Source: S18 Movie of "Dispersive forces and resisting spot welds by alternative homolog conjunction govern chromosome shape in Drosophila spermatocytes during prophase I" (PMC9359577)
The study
The authors image Drosophila melanogaster spermatocytes, with normal or rearranged chromosomes, to learn how chromosomes are arranged before and during the first meiotic division (M I). Fly males lack crossovers; paired homologs are held together by special conjunction proteins, including MNM.

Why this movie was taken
It is part of the analysis of where MNM is found on chromosomes. The live spermatocyte comes from a male without chromosomal rearrangements, with bam-GAL4-VP16 driving UASt-mnm-EGFP (MNM-EGFP, green, overexpressed) and with His2Av-mRFP (histone, magenta, marks chromatin). Spinning disc confocal z stacks (46 planes, 0.5 µm apart), shown as projections. The same sequence plays twice, the second time with different green display settings, so stronger green signals saturate. Magenta display was adjusted over time, so its brightness is not comparable between frames. Clock in h:min:s, from 0:00:00 to 1:45:46 in each showing, about 45 s per frame (worked out from frame count and clock). Scale bar 3 µm.

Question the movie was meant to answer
Where is MNM-EGFP relative to the chromosomes, and how do the chromosomes and the green signals behave during M I?

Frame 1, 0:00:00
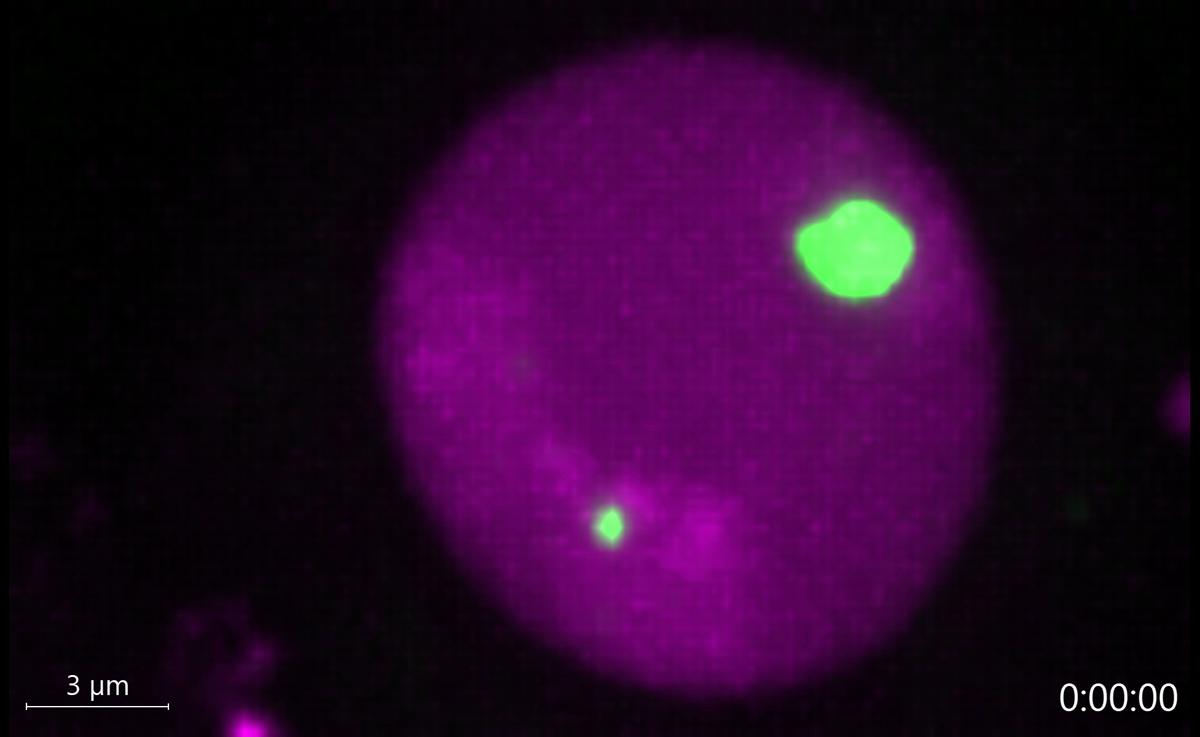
This is a primary spermatocyte preparing for meiosis I, with its chromatin still largely decondensed inside an intact nucleus. His2Av-mRFP fills a rounded nucleus about 13 µm across with a smooth boundary, and only vague denser patches mark chromatin along one side, so late prophase I before condensation is likely. Much of the histone signal is probably unbound nucleoplasmic protein.

At this stage the bivalents normally occupy three large territories near the nuclear envelope: one for each large autosomal pair and one for X-Y, usually shared with the tiny fourth chromosomes. Fly males make no crossovers, so conjunction proteins including MNM link homologs until anaphase I, when separase cleaves another member of the complex, UNO, and frees them. The movie asks where overexpressed MNM-EGFP sits on these chromosomes and what happens to it as they condense, attach to the spindle and separate.

MNM-EGFP is very unevenly distributed: one mass over 2 µm wide, a compact dot about 0.7 µm across beside a denser chromatin patch, and a barely detectable spot near another. In other work MNM foci in the nucleolus coalesce into one prominent dot at the X-Y pairing site in the rDNA (PMC6538143), so the mass is probably there, enlarged by overexpression. The small spots could be autosomal linkages, but overlap in a projection cannot prove chromosome contact.

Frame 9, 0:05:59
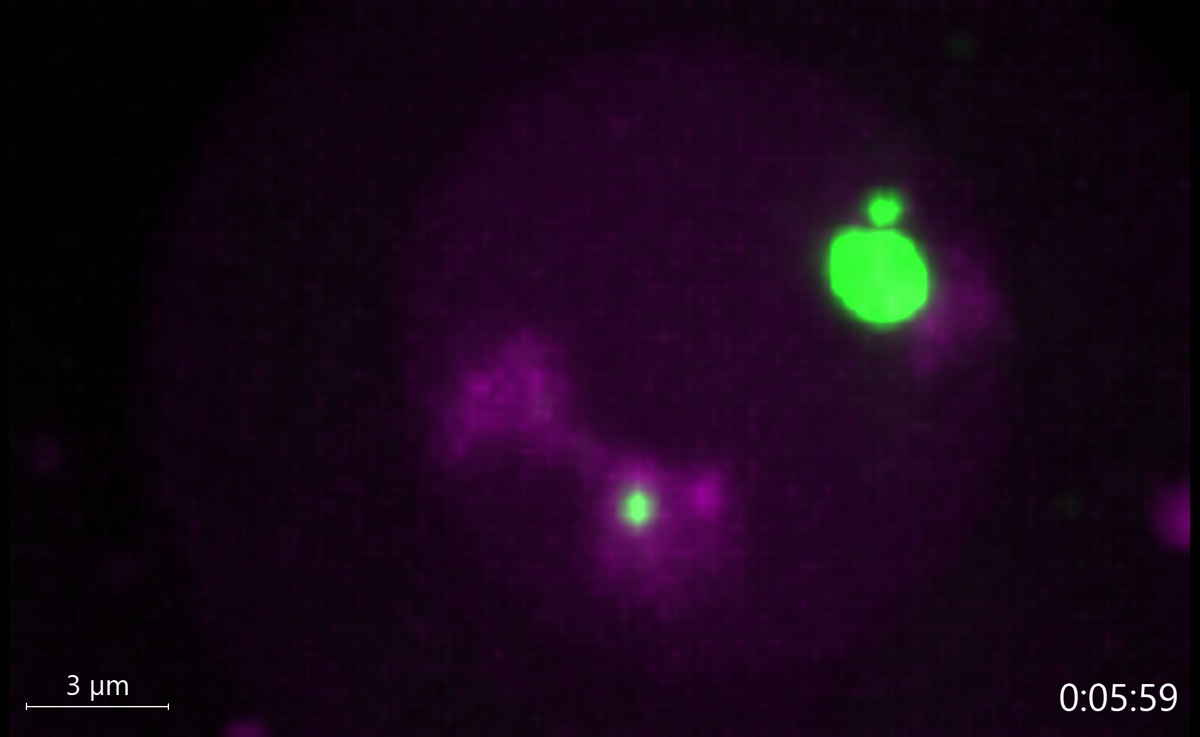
The spermatocyte enters meiosis I: its nuclear envelope loses its barrier function and chromatin condenses. Soluble His2Av-mRFP drains from the nucleus from about 0:03:44 and by 0:05:14 faintly fills the surrounding cytoplasm. The display changes cannot explain this redistribution, which supports the earlier guess that much of the histone was unbound. The nuclear outline persists faintly, fitting the semi-closed division of fly spermatocytes, in which membranes remain around the spindle region.

Three chromatin masses now stand out, probably the X-Y and two large autosomal bivalents. Two are still joined by a thin chromatin strand; the third lies beside the large MNM-EGFP mass, consistent with X-Y. The compact MNM dot stays with one of the joined masses, strengthening its case as an autosomal association.

The large MNM mass rounds up while a piece about 0.7 µm across appears at its edge at 0:01:30. The piece shifts along the edge, is hidden at 0:04:29, then reappears and is almost clear of the mass by 0:05:59. Nucleolar disassembly may be shedding excess MNM, but such shifting and hiding fit a separate body moving over the mass just as well.

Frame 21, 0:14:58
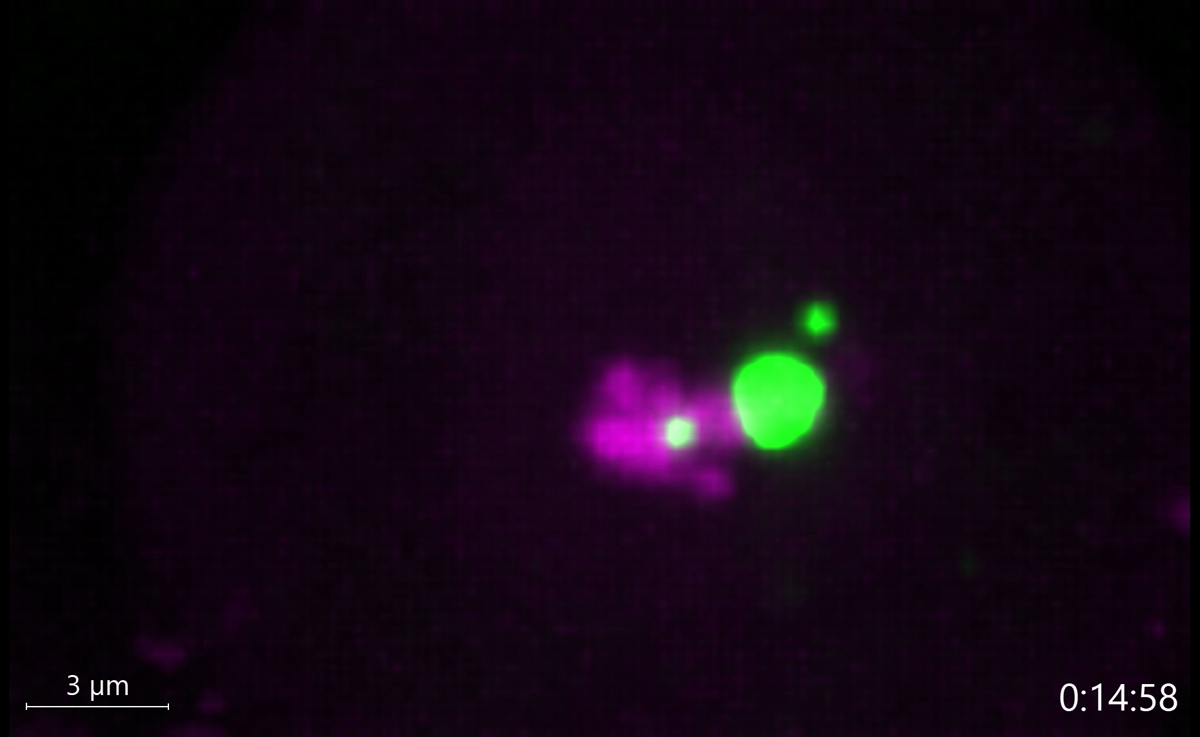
The spermatocyte is in prometaphase I, and its bivalents leave their separate territories and gather. The probable drivers are spindle microtubules capturing kinetochores, though the spindle is unlabelled. The autosomal masses shrink into compact, lobed chromatin as condensation continues. The large MNM-EGFP body stays about 7 µm from the autosomal dot until 0:10:28, then most of that gap closes after 0:11:58, leaving about 2 µm, so the approach is a fast movement rather than steady drift.

The chromatin beside the large body, probably X-Y, travels with it and shifts from its peripheral side to the side facing the autosomes. This supports a physical attachment, with the body perhaps carried as cargo. By 0:14:58 the bivalents overlap too much to separate in projection.

The compact dot follows the autosomal chromatin throughout, but at times lies where the two masses meet, so its assignment to one is less certain. The small MNM piece is clear of the large body by 0:07:29 and follows it loosely, without obvious chromatin. It could be shed excess MNM, or MNM on the tiny fourth bivalent, which His2Av-mRFP marks only weakly (PMC9612826).

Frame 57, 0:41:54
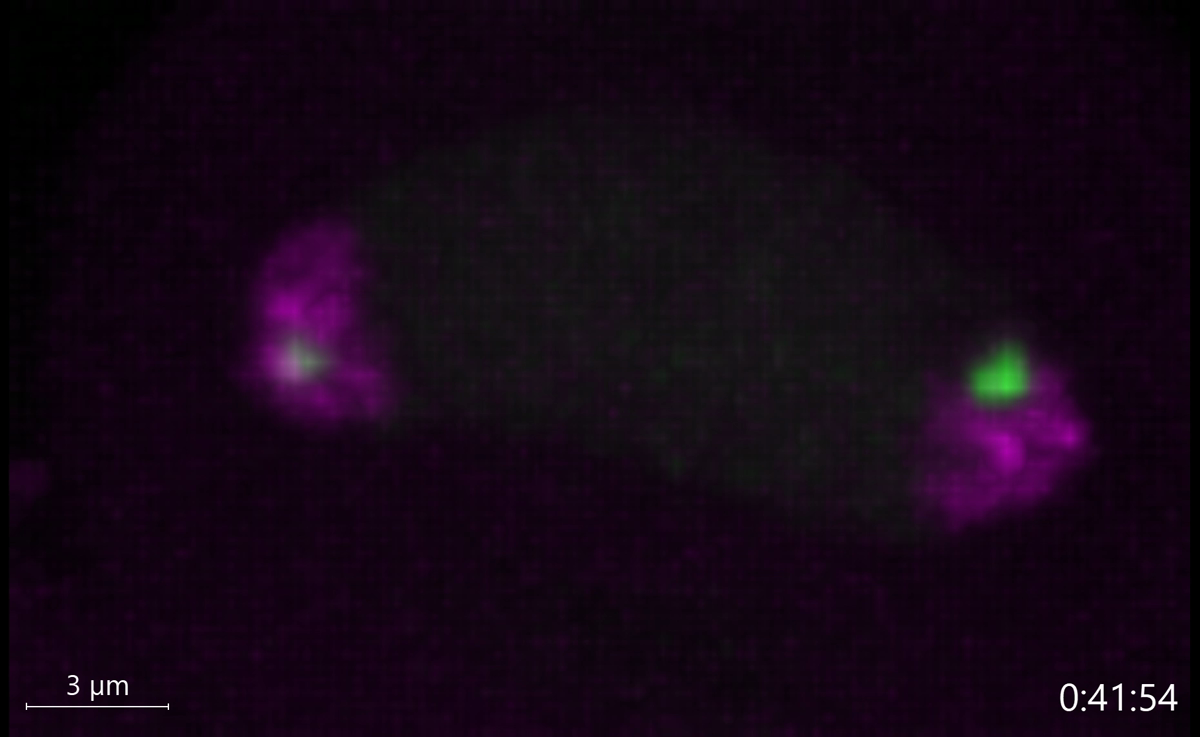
The homologs separate in this interval, and the large MNM-EGFP body is pulled in two as they do. By 0:17:12 the free piece has gone and a second focus of the same 0.7 µm size abuts the autosomal dot, moving clear of it by 0:19:27. The piece has probably joined or come to overlie autosomal chromatin, so calling it shed excess is less secure. Until 0:35:55 the bivalents stay clustered but keep rearranging, probably as kinetochores gain and correct spindle attachments.

Anaphase I begins between 0:35:55 and 0:36:40, when one chromatin mass leaves the cluster; a second follows by 0:37:24 with an MNM dot at its trailing end. The body, probably holding X and Y together, lags between the groups, stretches at 0:38:09 and by 0:38:54 has drawn out into two portions some 2.5 µm apart. Each has reached a chromatin group by 0:39:39, and the groups lie about 15 µm apart by 0:41:54.

Both portions shrink, leaving a focus of about 1.2 µm beside one group and a weaker one over the other, while faint MNM-EGFP fills the spindle-shaped region between them. This suggests that MNM disperses and is retained by the surrounding membranes. Separase cleavage of UNO could trigger the release, though it is not shown here, and degradation may contribute.

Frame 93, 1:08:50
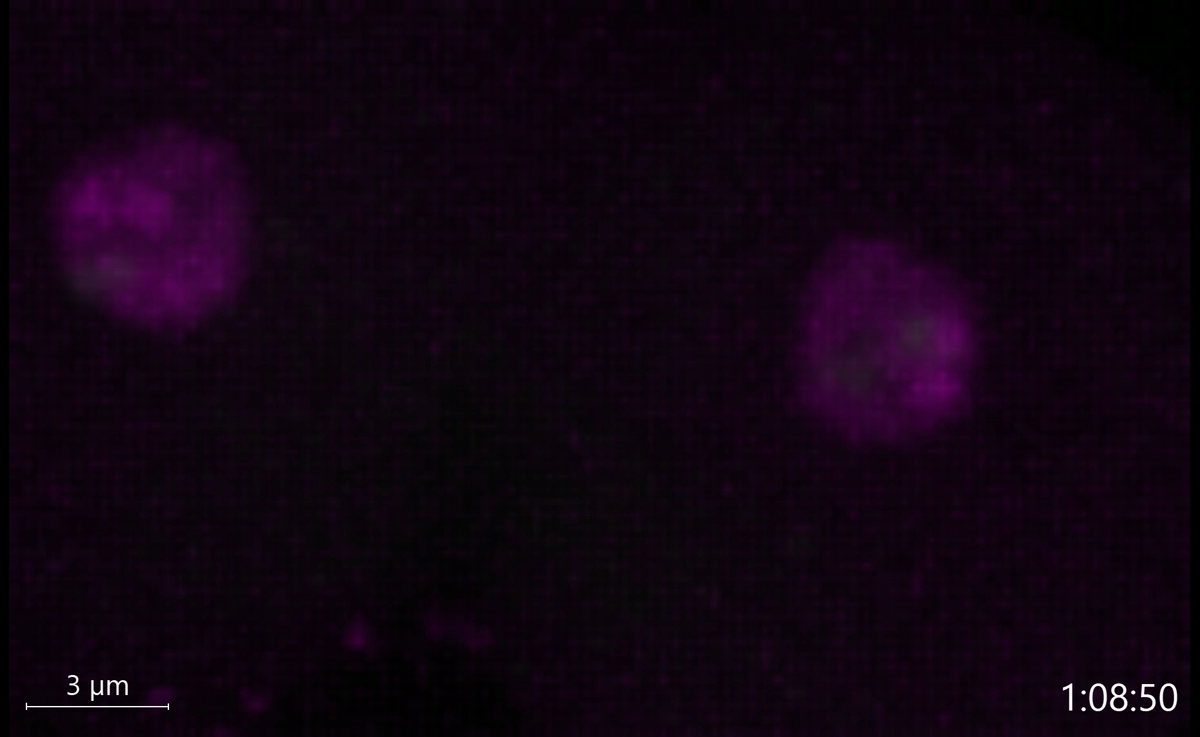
Telophase I gives way to two daughter nuclei, while the MNM-EGFP still on the chromosomes fades almost below what this display can show. The chromatin groups reach about 17 µm apart by 0:50:52, then separate no further and end about 16 µm apart. One rounds up by 0:55:22, the other not until about 1:04:20. Both become smooth-edged nuclei about 4 µm across, with more even His2Av-mRFP, fitting partial decondensation inside a reforming envelope, perhaps with histone import.

The strong MNM focus fades mostly by 0:50:52, whereas the haze between the groups lasts past 0:55:22 and is gone by about 1:04:20. Bleaching alone would not dim the focus first, so MNM probably disperses locally, then is degraded or diluted into the cytoplasm as the spindle membranes break down. The earlier idea of membrane retention still fits. Faint patches persist in both nuclei, perhaps at rDNA, so some MNM stays bound.

The haze bends inward on one side, and from about 0:57 a dark notch in the cell's edge appears midway between the nuclei, so a cleavage furrow is probably ingressing, though the cell surface is unlabelled.

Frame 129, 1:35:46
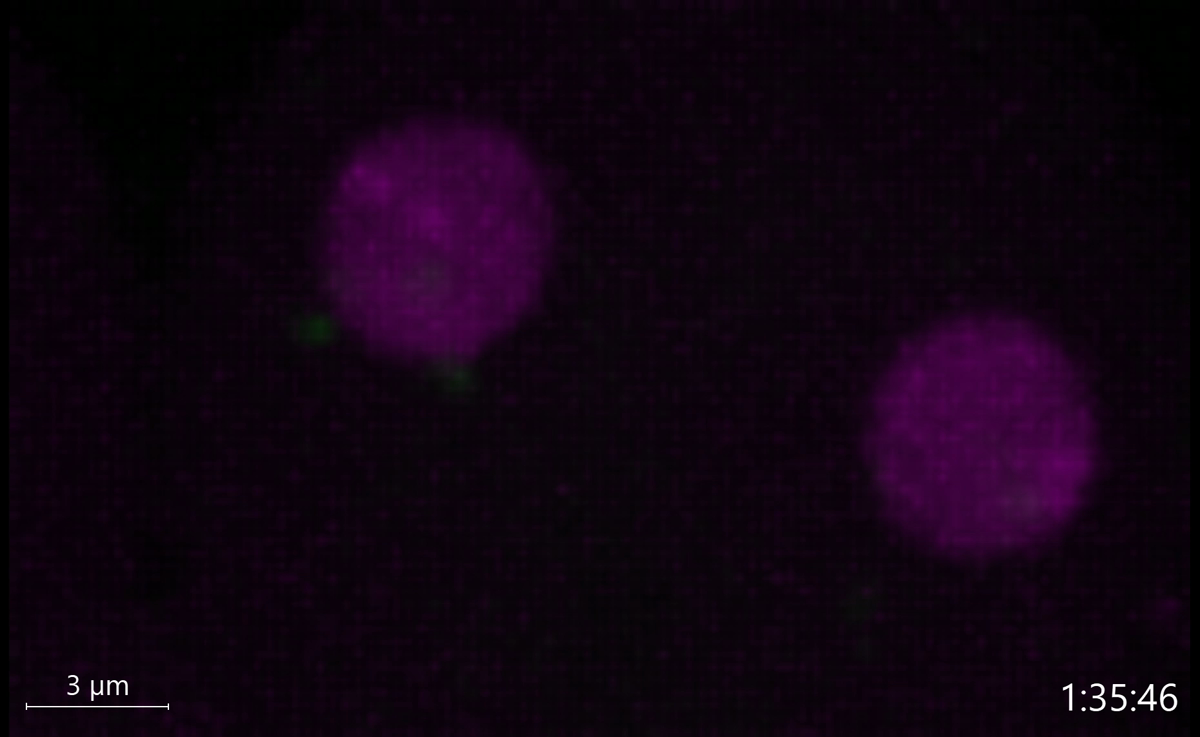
The two nuclei enter the interphase-like interval between meiotic divisions, growing and decondensing their chromatin. Each swells from about 4 to 5 µm across, roughly doubling in volume, while His2Av-mRFP becomes more even apart from a few dense patches. This supports the earlier inference of a working, reformed envelope, probably importing proteins.

The nuclei also approach, from about 16 to 10 µm by 1:22:18, then part again to about 12 µm after 1:26:47. Cytoskeletal repositioning after spindle breakdown could do this, though some may be rotation in the projection. The notch between them is no longer seen, and one curved cytoplasmic outline arches over both, so the furrow I suggested is less secure: it may have regressed, or the daughters may overlap.

MNM-EGFP does not rebuild strong chromosomal foci, and its faint nuclear patches weaken. Known male conjunction ends at anaphase I, so none is expected. Weak spots outside one nucleus from about 1:22:18 shift position between frames; they may be residual MNM aggregates or autofluorescent organelles.

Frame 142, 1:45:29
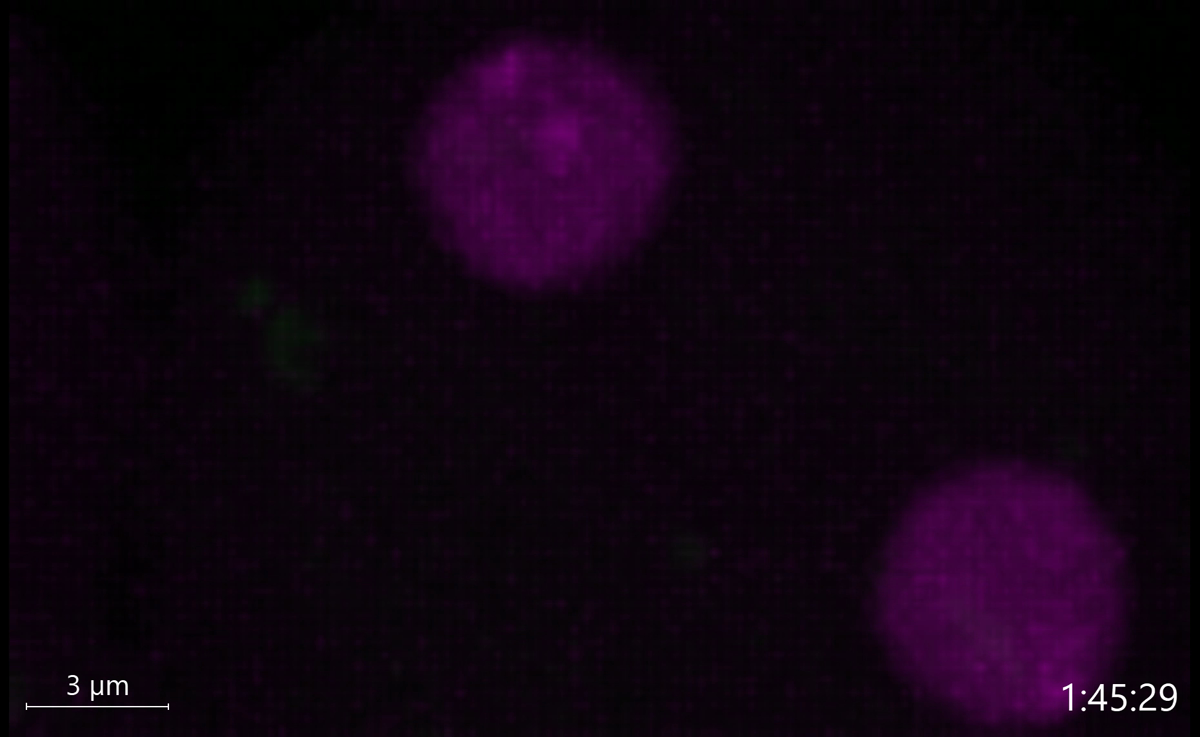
The two nuclei stay in the interval between the meiotic divisions and keep enlarging, from about 5 to 5.5 µm across, which fits continued import through the reformed envelope. His2Av-mRFP still fills each nucleus evenly to a smooth edge, apart from a few denser chromatin patches that are clearest in one nucleus. Neither nucleus shows chromatin condensing or histone leaking out, as happened on entry into meiosis I, so meiosis II has not visibly begun.

The nuclei drift from about 12 to 13 µm apart and their axis turns by some 20°, perhaps through cytoskeletal repositioning or rotation of the whole cell.

MNM-EGFP forms no new chromosomal foci, consistent with conjunction ending at anaphase I. A very faint patch lingers in one nucleus and is lost from the other. The weak spots near one nucleus end up almost 4 µm from its edge after 1:40:15, so they are cytoplasmic, not held by chromatin or the envelope; residual MNM aggregates and autofluorescent organelles both remain possible.

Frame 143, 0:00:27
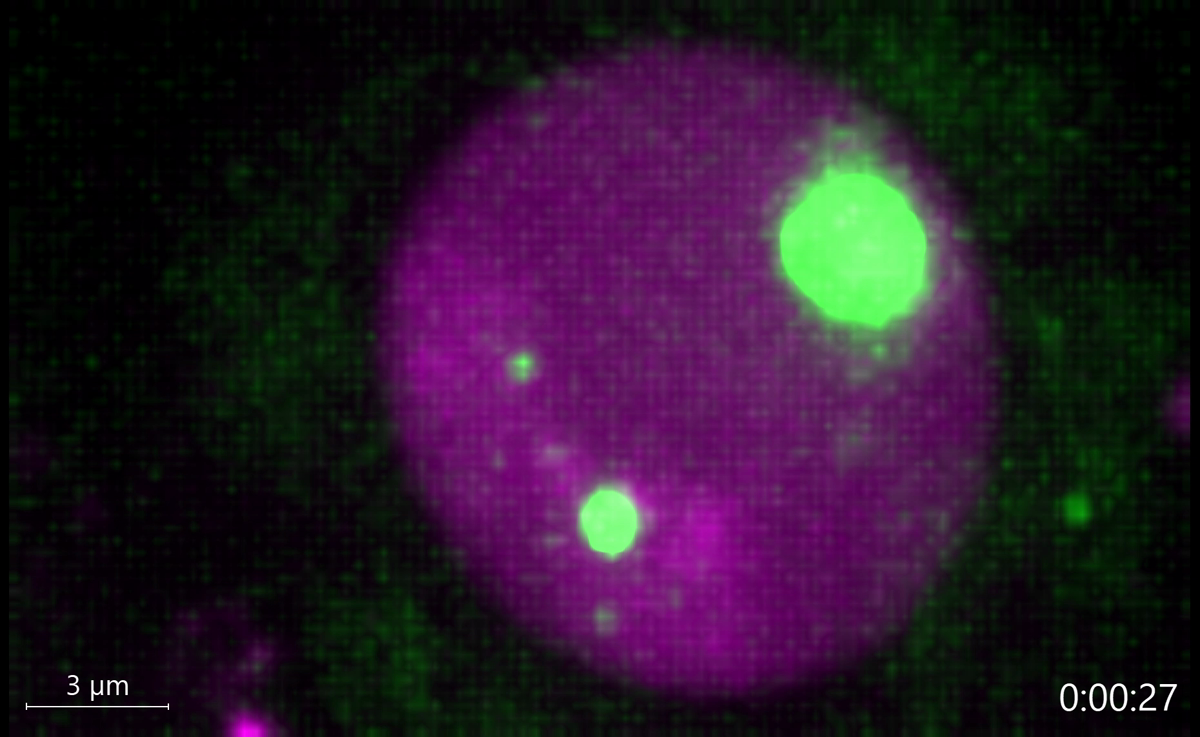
This is the same spermatocyte back in late prophase I, replayed with a stronger MNM-EGFP display, so it has not re-entered division. The same images carry clock times about 20 s earlier than in the first showing. The display now shows where the minor pools of MNM lie.

Besides the large body and the compact dot, both of which look bigger only because they saturate, a clear small MNM focus about 0.6 µm across sits at the edge of the other peripheral chromatin patch. Fainter spots lie close to the dot, some along the line between the two patches. Each probable autosomal territory therefore has at least one MNM focus before condensation, although projection cannot prove contact.

The weak fringe on two opposite sides of the large body is probably scattered light from so bright a deposit, so it should not be read as protein on surrounding rDNA or nucleolar material. A grainy haze in the cytoplasm may be newly made MNM-EGFP or autofluorescence. One discrete spot already lies outside the nucleus, so the late cytoplasmic spots need not be MNM released from chromosomes.

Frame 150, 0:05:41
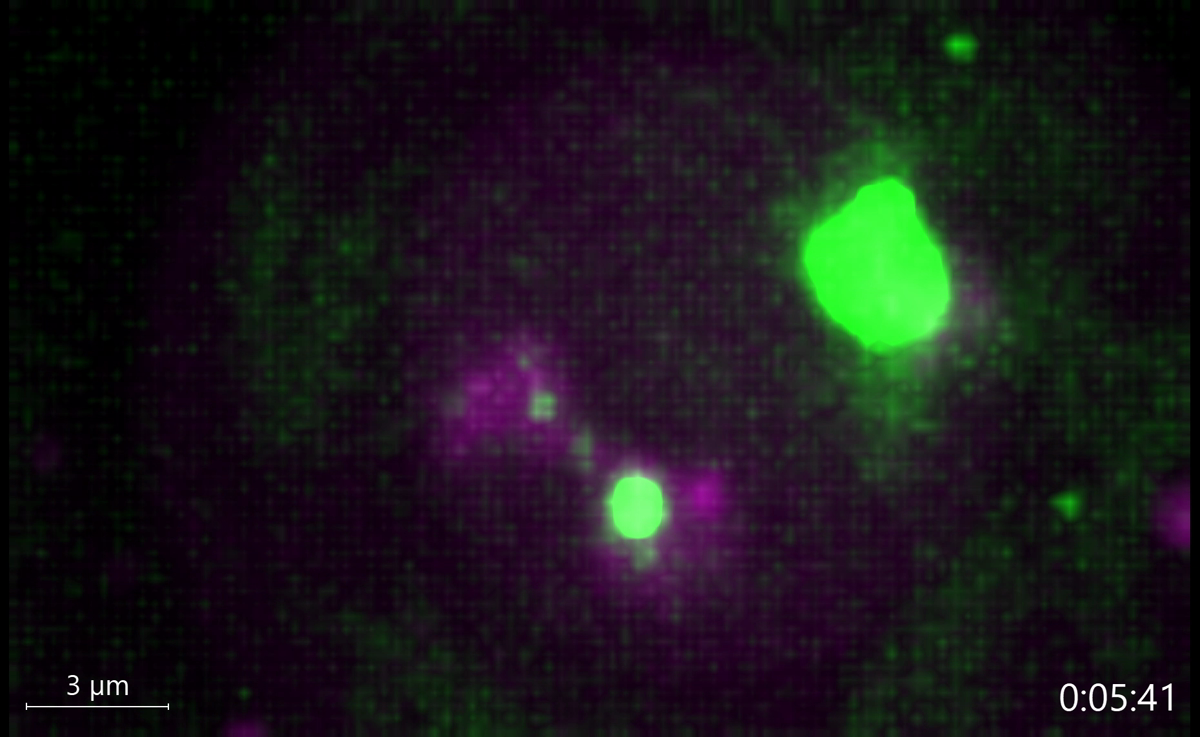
The bivalents condense and draw in their minor MNM-EGFP foci as the nuclear envelope becomes permeable. The small focus at the other autosomal territory stays about 4 µm from the compact dot through 0:04:56, then comes within 3 µm by 0:05:41, now on the condensed chromatin. A fainter satellite closes from about 2 to 1 µm from the dot, and weak foci line up along the strand joining the two masses. Such coordinated movement with chromatin strengthens the case for real attachment, perhaps at several residual linkages along the autosomes, though the strand itself could join different bivalents.

These foci remain while soluble His2Av-mRFP drains, so their MNM is probably bound rather than freely diffusing. The large body's fringe keeps the same two-sided form throughout, as scattered light would, and says nothing reliable about nucleolar remnants.

Two cytoplasmic spots precede this drainage, supporting an origin other than release from chromosomes.

